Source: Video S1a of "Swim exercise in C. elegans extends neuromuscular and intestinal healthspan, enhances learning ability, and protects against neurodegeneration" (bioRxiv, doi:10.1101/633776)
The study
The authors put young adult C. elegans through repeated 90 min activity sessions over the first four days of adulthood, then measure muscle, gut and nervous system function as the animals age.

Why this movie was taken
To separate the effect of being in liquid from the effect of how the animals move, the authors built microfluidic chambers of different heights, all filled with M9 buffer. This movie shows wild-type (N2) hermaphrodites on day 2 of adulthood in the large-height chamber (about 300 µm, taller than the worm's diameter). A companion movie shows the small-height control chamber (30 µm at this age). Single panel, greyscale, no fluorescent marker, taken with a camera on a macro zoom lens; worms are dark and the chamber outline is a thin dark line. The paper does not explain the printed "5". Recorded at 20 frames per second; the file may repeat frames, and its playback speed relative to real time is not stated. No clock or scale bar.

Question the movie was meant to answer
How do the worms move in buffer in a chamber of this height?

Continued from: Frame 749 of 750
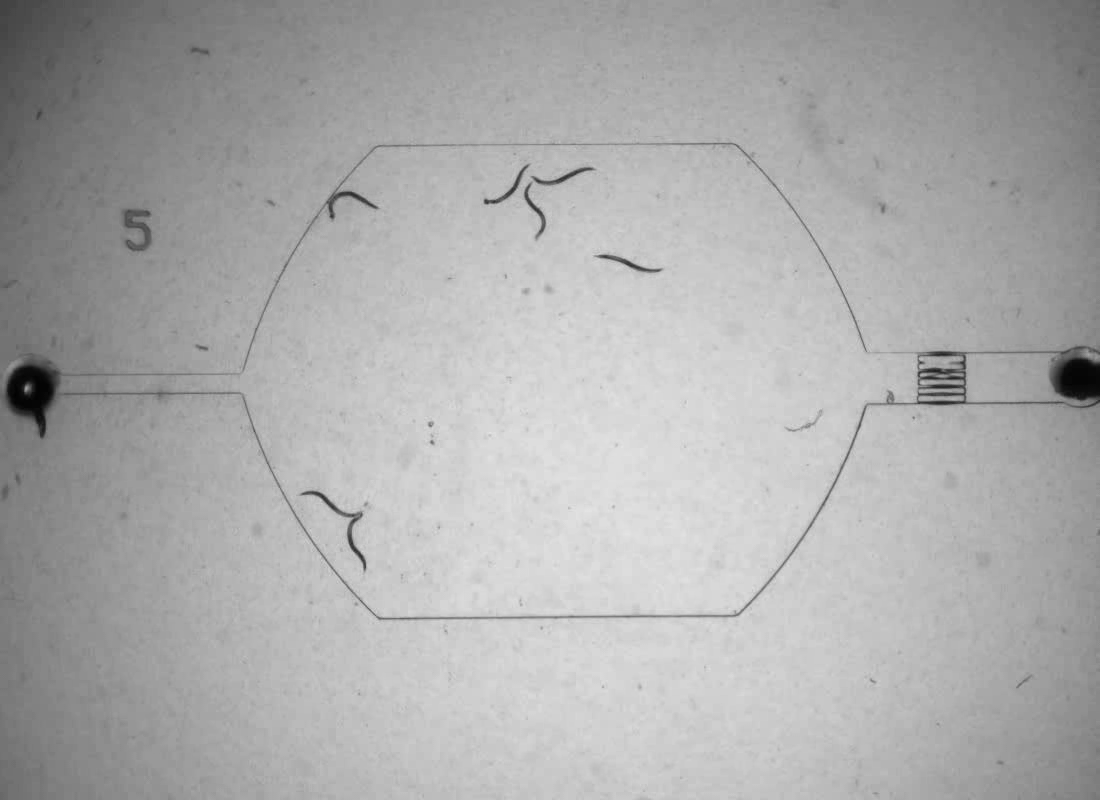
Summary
In tall, buffer-filled chambers, body-wall muscle of day-2 adults bends a pressurised body against low mechanical load. From other work, motor neurons excite one side while relaxing the other, and stretch feedback helps pass bends tailward. Here all seven worms reversed curvature from the first frames to frame 749 without a lasting stop. A cycle typically took 17–28 frames, and only about half to two-thirds of a wave was usually present along the body. Image repeats suggest that 20 frames per second were stretched to 25, so the movie would last about 30 seconds and the rate would be about 0.9–1.5 cycles per second.

Three worms closed into coils: the middle worm of the top group near frames 10, 70, 120 and 720; the worm nearest the wider channel repeatedly until 335; and the top-wall worm between 340 and 490. Some coils lasted more than two ordinary cycles, yet bending always resumed.

Travel was unequal. The worm nearest the wider channel moved about two body lengths inward after frame 377, once its deep curls had ceased; the top-wall worm ended about 1.7 body lengths from its start, moving mostly along the wall; a side-wall worm kept one end held. The two lowest worms met tip to tip at 461 and stayed joined.

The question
The worms swim, with alternating whole-body bends of one C or a shallow S, occasional deep coils and slow net travel. Frames 1, 189, 377, 565 and 749 show these postures. The rate approaches the 1.5 Hz reported in bulk fluid (PMC2430527), and the freest worm's roughly 0.13 body lengths per second is similar to the speed there. In the companion 30 µm movie, worms hold wavier postures and their outlines change about fourteen times less between views; most lie in one overlapping cluster, so crowding also contributes. The pair supports height, rather than buffer, as what permits swimming, but one movie of each is not a statistical test. Absolute rates depend on the unstated playback speed, and movement cannot reveal muscle effort or long-term exercise benefit.

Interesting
1. *Two kinds of curling.* The middle worm holds coils for up to two cycles or more; the worm nearest the wider channel curls about every 26 frames until frame 185, curls twice more, and after 335 beats evenly and travels. Prolonged one-sided contraction is probable, its trigger unknown. Depth alone does not explain it, since a worm in the companion movie also holds a loop. I am confident of the curls, not their cause. Track midlines at full frame rate with muscle or motor-neuron calcium imaging, and vary chamber height.

2. *Joined but not synchronised.* The lowest pair stays attached by thin tips, one of which carried a dark knob before contact, so debris or sticky material probably holds them. Their cycles, about 20 and 22 frames, still slip past one another, and the three upper worms that touch repeatedly keep different periods. Confidence is fairly high for attachment, moderate for the lack of lasting synchrony. Image junctions at high magnification, compare washed worms, and record pairs for longer.

3. *Bending uncoupled from travel.* The held side-wall worm keeps bending while a free one crosses open fluid. Its motor rhythm does not require net progress, though its slower and less regular cycle suggests that holding may alter it. I am fairly sure of the uncoupling. Compare bend frequency, calcium activity and oxygen consumption in tethered and free worms.

